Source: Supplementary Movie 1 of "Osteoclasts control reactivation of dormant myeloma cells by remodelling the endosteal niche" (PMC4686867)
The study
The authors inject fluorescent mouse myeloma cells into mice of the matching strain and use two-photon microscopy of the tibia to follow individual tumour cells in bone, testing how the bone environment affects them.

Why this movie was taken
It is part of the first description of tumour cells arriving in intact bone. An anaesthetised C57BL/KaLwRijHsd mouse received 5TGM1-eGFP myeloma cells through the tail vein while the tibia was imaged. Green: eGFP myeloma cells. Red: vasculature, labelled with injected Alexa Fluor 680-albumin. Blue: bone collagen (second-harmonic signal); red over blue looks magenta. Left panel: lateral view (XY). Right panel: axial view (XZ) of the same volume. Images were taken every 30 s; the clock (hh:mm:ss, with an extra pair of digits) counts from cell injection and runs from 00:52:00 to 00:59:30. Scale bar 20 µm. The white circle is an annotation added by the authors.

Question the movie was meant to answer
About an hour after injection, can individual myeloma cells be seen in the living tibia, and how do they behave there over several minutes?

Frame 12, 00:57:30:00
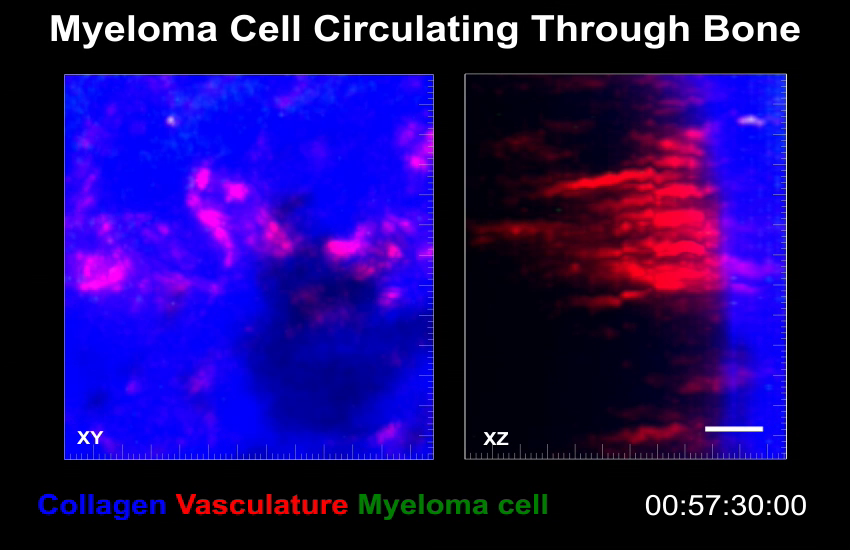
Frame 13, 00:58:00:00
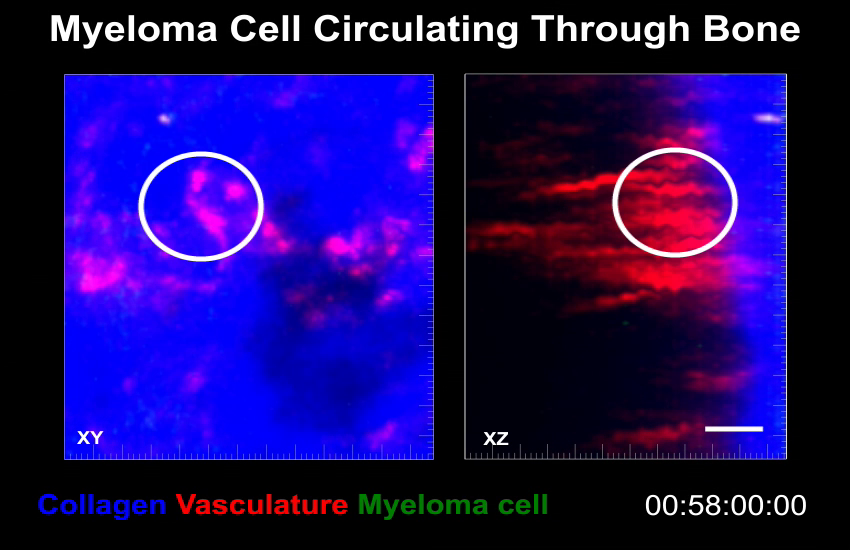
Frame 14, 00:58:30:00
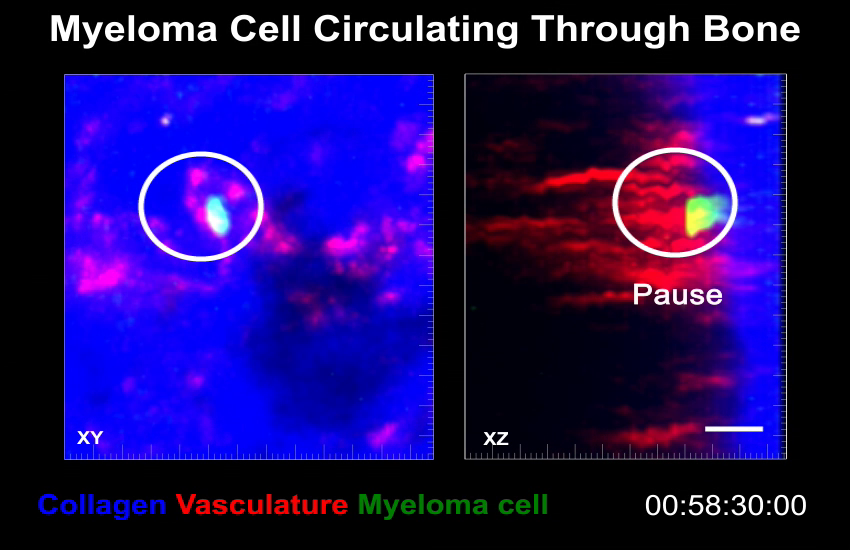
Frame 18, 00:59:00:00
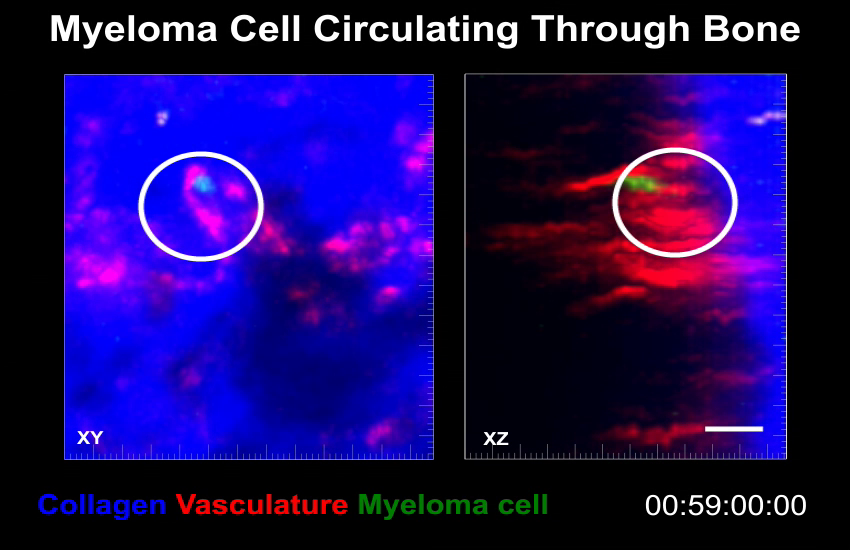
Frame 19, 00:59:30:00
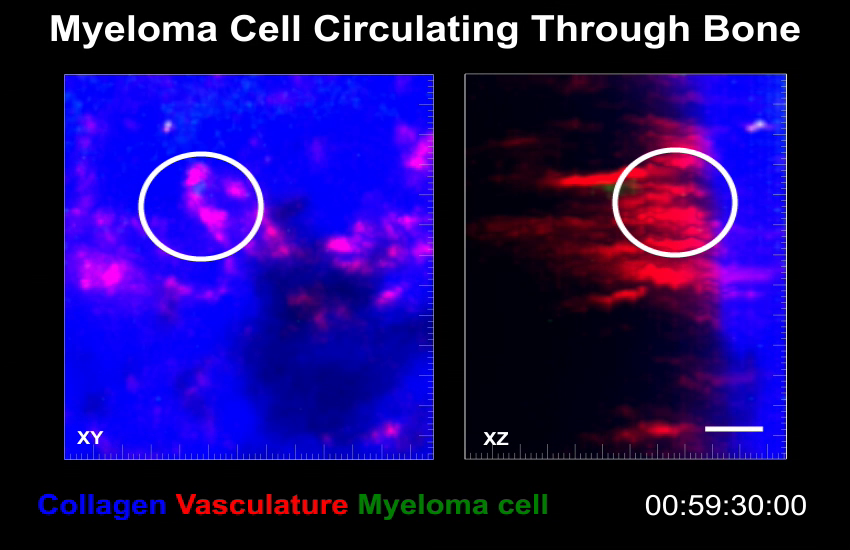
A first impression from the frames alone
A myeloma cell slows briefly in a narrow curved endosteal vessel, then leaves within one scan interval. Seen: the site has no cell-sized eGFP at 58:00. At 58:30 it holds a bright elongated body about 7 by 14 µm, and by 59:00 that place is empty. The body spans several optical sections, so it was not in free flow. Inference: a vessel arm about as wide as the cell, or weak wall contact, held it for seconds. The notes establish the slowing, but its cause is open. A short hold next to bone could be a sampling step before either settling or moving on. Frames 14 to 17 are a playback freeze, so they add no dwell time.

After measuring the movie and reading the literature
Circulating myeloma cell held seconds, then abruptly gone
One cancer cell in a mouse shin-bone vessel probably stayed put for about four to five seconds and came or went in roughly a second or less; a much fainter green object appeared deeper near the same loop afterwards, and why the cell was held cannot be told.

This rests on one circulating cell, and the tests that would give a cause (flow speed, endothelial label, adhesion blockade, more cells) cannot be run on this movie.

A green cell appears for one time point in the lower arm of the curved vessel and is gone from that place in the next: 2.2, then 225.6, then 1.5 on the display scale. Frames 14-17 are one repeated image. The reader's size is fair.

'Leaves' needs correcting. A smaller object lies near the upper bend, about 21 um deeper, at 59:00, with a faint patch about 8 um deeper again at 59:30. The sites were dark before. It may be the same cell, a fragment or another cell: summed green is a fifth, then a twentieth, of the original. No green cell is marked at 1:01 in Fig. 1.

The most useful evidence is the axial view. The marrow-side face of the cell is flat at a single depth, varying 0.01 um over 8 um. None of 18 edges of the Movie 2 cell comes near (0.70-6.14 um), although that cell is at least as saturated. The simplest reading is that the cell was there while the planes on one side of the cut were scanned and absent for the rest. If the stack filled 30 s, it stayed about 4-5 s and changed place within about one slice. These times are inferred; Methods give 2-3 um steps and 30-s intervals, not stack duration or direction, so the cut could be arrival. A sample jerk is unlikely but not fully excluded: red vessels show no step in the rows below, where a sideways shift of about 1.4-2 um would show, but the check is blind at the cell's own rows. The same face is visible, unremarked, in the published Fig. 1b.

So a hold of seconds is likely for this cell. Why is untested. The arm's red width, 5.4-8.9 um, is near the cell's short axis, which allows a tight fit, but a saturated projection does not resolve the lumen or prove the cell was inside it. Slow flow and weak adhesion remain open. A 'sampling step before settling' has no support.

The authors already show this cell as circulating and briefly captured, and say 30-s sampling undercounts. Slow movement in tibial marrow vessels is reported for neonatal stem cells (PMC9346000). What is left is the seconds-scale timing in one cell; my searches found no match, but four likely sources could not be opened. A modest new case of a known kind. Single-plane imaging at 10 Hz with an endothelial label would decide.

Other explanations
1. Free flow with no hold. Seen against: coherent body over about 14-20 um of z. For: stack time unpublished. 8%.

2. Whole-sample jerk that cut the cell. Against: no red step in the rows where the check works; visible jerks in Movie 2 frames 9 and 13 give spikes and notches, not a clean face. For: the check is blind at the cell's rows and to some directions; the Movie 2 positive control was clear in frame 13 (45.0 against 25.6 in undisturbed frame 12) but weak in frame 9 (33.1). 6%.

3. Clipping or display cut. Against: red continues through the plane; the published Fig. 1b has the same face, although it comes from the same data; saturation is matched. 3%.

4. Naturally flat cell face. Against: 0 of 18 comparison edges. But these are one cell, not 18 independent cells. 3%.

Separate question, identity of the 59:00-59:30 object: same cell moved on and partly captured or dimmed by depth 50%, shed fragment 20%, another cell or debris 30%. No test here separates them, so onward movement is not claimed.

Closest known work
Nearest: PMC4686867 (source, opened in passages and Fig. 1). Same: this very cell, briefly captured in a vessel. Left as new: only the seconds-scale residence and mid-scan change read from its flat face, in one cell.

PMC9346000 (opened in passages): intravital imaging of undrilled mouse tibia; some neonatal stem cells move in vessels much more slowly than sinusoidal blood flow, read by its authors as possible active homing. Same: slow cells in tibial marrow vessels. Differs: cell type, age, minute-scale tracking.

PMC6082970 (opened in passages): two-photon imaging of cancer cells in live marrow, perivascular migration; no seconds-scale intravascular hold in the passages read.

PMC8795452 (opened in passages): myeloma cells in a sinusoid chip; in vitro egress.

PMC4322988 (abstract only, not opened): prostate cancer cell rolling on an E-selectin/SDF-1 channel.

PMC2570168, PMC5318658, PMC1852222 and PMC3033875 were tried from memory and are not in the open collection; no claim rests on them.

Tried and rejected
Playback freeze as dwell time: rejected, repeated images. Saturation as the cause of the sharp face: rejected by the matched comparison. First edge comparison used unequal row choices and only the marrow face for position; redone with equal 8 um windows on both faces. The bone face of the 58:30 cell could not be measured because the circle covers it. Some Movie 2 rows had sharp edges (minimum 1.45-1.55 um in jerk frame 9), but no 8 um stretch did. Red-continuity check: simulated shifts show it is insensitive at the cell's rows. Fixed-spot drift measure: failed through panel ticks and circle; bone edge used. Displacement of plasma label by the cell: uninformative (169 against 165 before), so position inside the lumen is not shown. Literature on mid-stack truncation: nothing relevant.

